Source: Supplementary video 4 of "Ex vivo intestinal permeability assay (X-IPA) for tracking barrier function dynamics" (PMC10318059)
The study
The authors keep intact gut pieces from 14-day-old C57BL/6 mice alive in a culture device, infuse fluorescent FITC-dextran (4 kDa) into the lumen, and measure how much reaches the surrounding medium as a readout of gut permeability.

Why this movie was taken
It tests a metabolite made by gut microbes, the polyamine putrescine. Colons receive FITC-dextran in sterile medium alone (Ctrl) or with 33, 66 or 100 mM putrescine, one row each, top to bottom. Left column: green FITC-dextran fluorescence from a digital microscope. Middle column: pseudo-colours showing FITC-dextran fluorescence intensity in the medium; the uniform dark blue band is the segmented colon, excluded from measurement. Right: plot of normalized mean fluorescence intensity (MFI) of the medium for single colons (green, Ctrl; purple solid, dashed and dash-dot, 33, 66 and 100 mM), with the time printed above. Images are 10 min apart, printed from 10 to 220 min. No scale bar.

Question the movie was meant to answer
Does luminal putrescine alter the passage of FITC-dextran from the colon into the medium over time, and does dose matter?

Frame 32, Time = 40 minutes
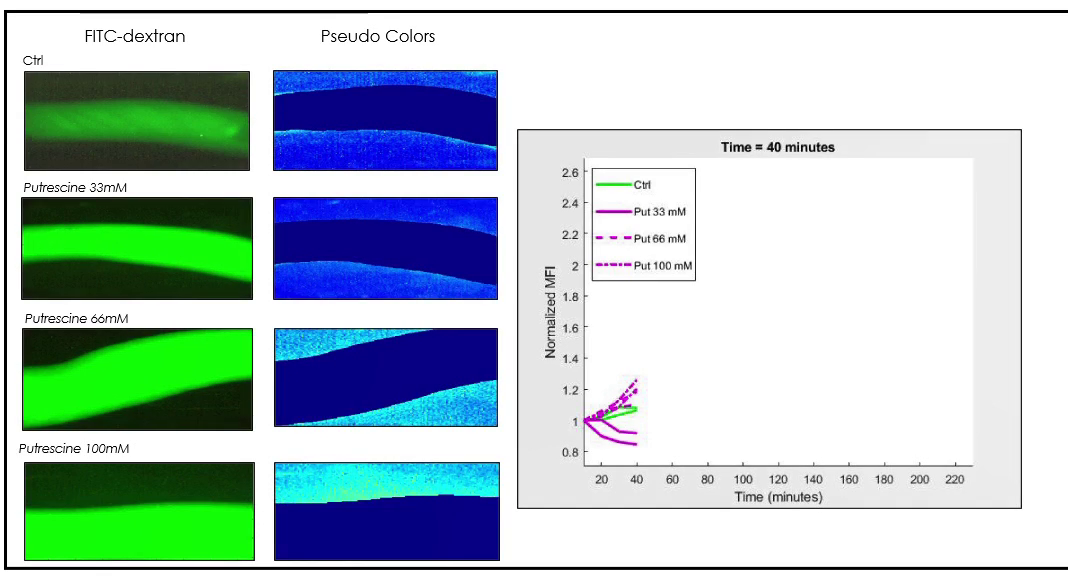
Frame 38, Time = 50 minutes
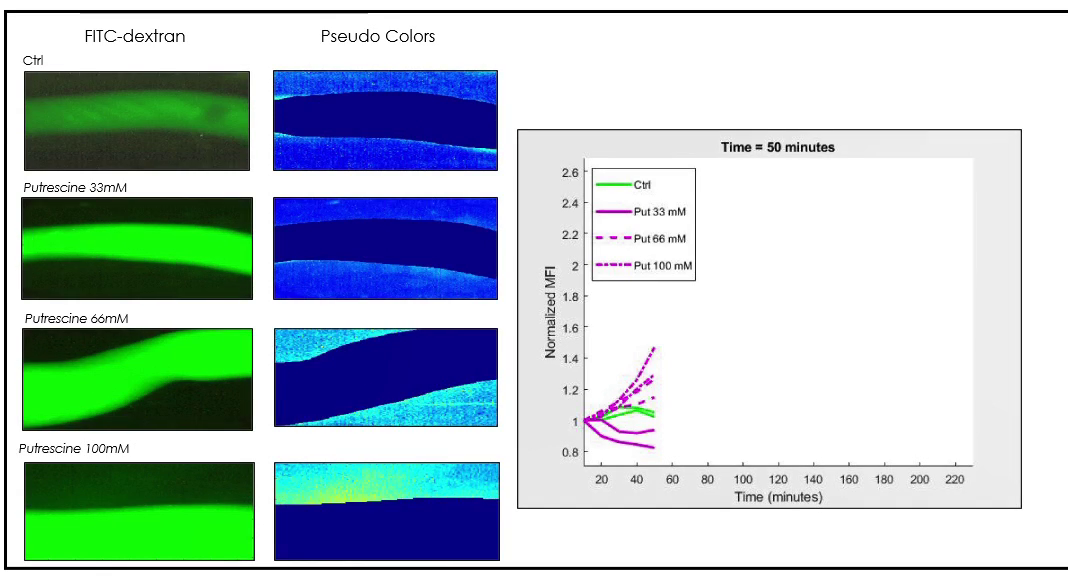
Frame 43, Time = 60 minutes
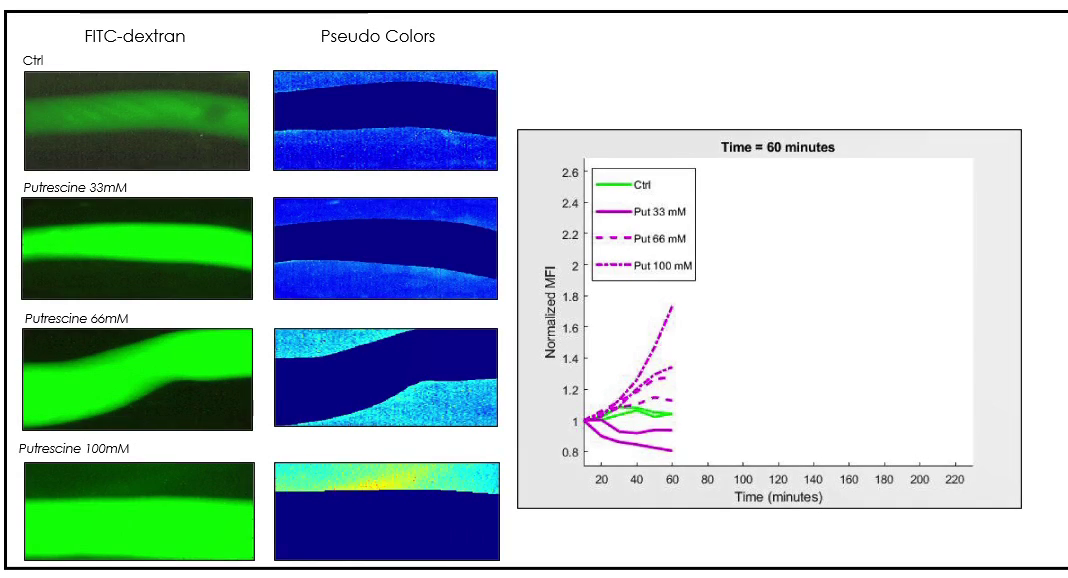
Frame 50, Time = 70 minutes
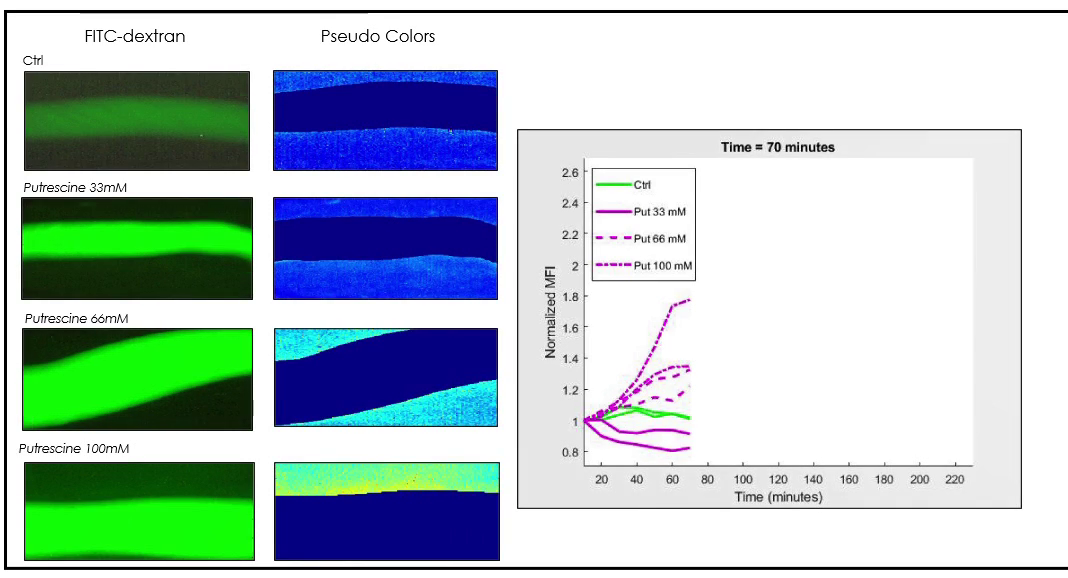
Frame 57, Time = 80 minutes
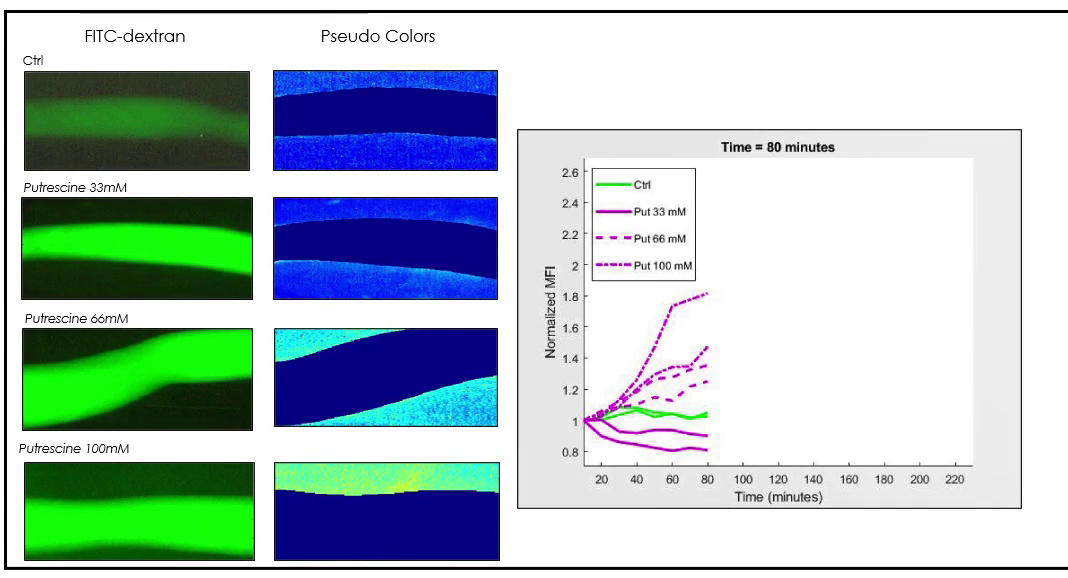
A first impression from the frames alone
A 66 mM colon bends at the same place about every 30 minutes, then stops as its leak accelerates. Seen: a sharp bend with an indentation in about the same stretch appears near 50, 80 and 110 min (frames 38-43, 57-61, 75-78) and straightens in between. No comparable bend appears after about 120 min, and the colon lies straighter to the end. The 66 mM trace probably belonging to this colon surges at 120-130 min. Established: colonic smooth muscle shows slow motor patterns, and polyamines can depress gut smooth muscle contraction. Inference: putrescine crossing the failing epithelium may reach muscle and enteric neurons and quiet them, so loss of motility would be a second sign of barrier failure. Three bends sampled every 10 min could be chance or aliasing of faster contractions.

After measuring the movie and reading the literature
Colon pinches recur; leak-linked stop not shown
One putrescine-filled mouse colon pinched at the same spot in three pictures, each three pictures apart, and its left end went on narrowing twice after the last pinch, so the movie does not show that the leak switched its movement off, and pictures 10 minutes apart cannot give the true rhythm.

What cannot be tested comes first. The movie has one displayed 66 mM colon and pictures 10 minutes apart, with no drug blocking nerve or muscle. Neither the cause of the bends nor their true rhythm can be established.

The bends are real. In 3 of 21 measured pictures the lower wall indents 11-13 pixels at the same mid-length place and the tube narrows there; the other 18 show less than 2 pixels. The pictures are distinct. Matching medium brightness to the plotted curves identifies this colon as the steadily rising 66 mM trace and shows the green pictures run one step ahead of the plot. The bends are near 60, 90 and 120 minutes, as in the paper's filmstrip.

The claim that movement stops is too strong. The left end narrows in three other pictures, again three apart, two of them after the last bend. It lies at the crop edge and a stricter detector recovered only four of the six events, so this part is less secure than the bends. The last five pictures are quiet.

The leak evidence is mixed. The steepest ten-minute step in the plotted trace does fall at 120-130 minutes, as the first reader said. But it is a single step: the average rise is faster before it than after it, and medium above the colon levels off while medium below continues to rise as the colon moves towards it. The analysis mask follows the tissue, so part of the step may be geometry; I could not separate this.

Pinches are not restricted to high-leak colons. The control shows two clear ones in 23 pictures, one late, and the 33 mM colon one. The 66 mM colon has more, so an effect of treatment on movement is not excluded. In the other movies, the colon leaking under B. adolescentis bends in pictures 13, 19, 21 and 22 of 22, with wall sag two or more times that of its other pictures. That argues against leak alone silencing movement, but it does not test putrescine.

I favour ordinary spontaneous contraction, sampled too slowly. Isolated mouse colons contract every few minutes, and many such periods would appear in every third picture. A single evenly spaced triple occurs by chance 7.5% of the time. Passive buckling of a tied, pumped tube remains possible. Putrescine inhibition of mouse colon contraction is already published. The paper shows the bends in Fig. 2B without comment, and the supplementary figures and text contain nothing on motility.

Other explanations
1. Passive or pump-driven buckling of the tied tube, about 15%. For: same site bends; syringe-pump infusion and tied ends (Methods; Fig. 1A). Against: narrowing is local; other rows do not pinch in the same pictures, though whether they shared a device and pump is unknown.
2. Putrescine silences muscle or nerves as the barrier fails, about 8%. For: five quiet final pictures; steepest leak step at the last bend; putrescine inhibits mouse colon ring contraction (PMC5475348). Against: left-end narrowing twice after the last bend; a leaking B. adolescentis colon bends late (this tests leak, not putrescine); control and 33 mM colons pinch rarely at all times, so five quiet pictures are not unusual.
3. Other, including movement of the site out of the crop, about 2%.
Not an explanation but a caution: an equally spaced triple among 21 pictures arises by chance 7.5% of the time (100 of 1330). The second triple was found after looking and is only suggestive.
Spliced or repeated pictures: rejected.

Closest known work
PMC5475348 (passages opened), nearest: putrescine inhibits spontaneous contraction of adult mouse colon rings (IC50 63 uM amplitude, 805 uM frequency). Same: putrescine and mouse colon movement. Differs: bath application, adult rings, no leak. Left as new: only the possible timing of movement against leak in one intact colon, which is not established.
PMC4021129 (passages opened): isolated mouse colon shows motor complexes every 1-3 min; flushed, minimally stimulated colons show none or 0.16/min. Same: spontaneous contraction. Differs: fast video, no putrescine.
PMC10741935 (passages opened): colonic motor complexes at 1, 3 and 5 weeks; not fully developed at 1 and 3 weeks. Same: young mouse colon. Differs: no putrescine, no leak.
PMC5383292 (not opened, abstract in search): neuropeptide S lowers rat duodenal motility and raises paracellular permeability. Same: both measured. Differs: species, region, agent.

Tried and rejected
Half-maximum edge tracking failed in the dim control. Automatic width residuals in other movies gave false events where tissue leaves the crop or segmentation fails, and so did the local-pinch version for several colons, including 100 mM picture 3; none of those counts are used. The EtOH colon looked pinched by eye in pictures 10 and 16, but only picture 10 passed the local-pinch cut (29%), and 16 did not; its upper-edge sag is also large in pictures 1-2 from its resting curve. Nominal bend times 50, 80, 110 were replaced by 60, 90, 120. Normalised MFI of 33 and 100 mM rows was not used. Trace reading had gaps at dashes, so trace values carry an error of a few hundredths.

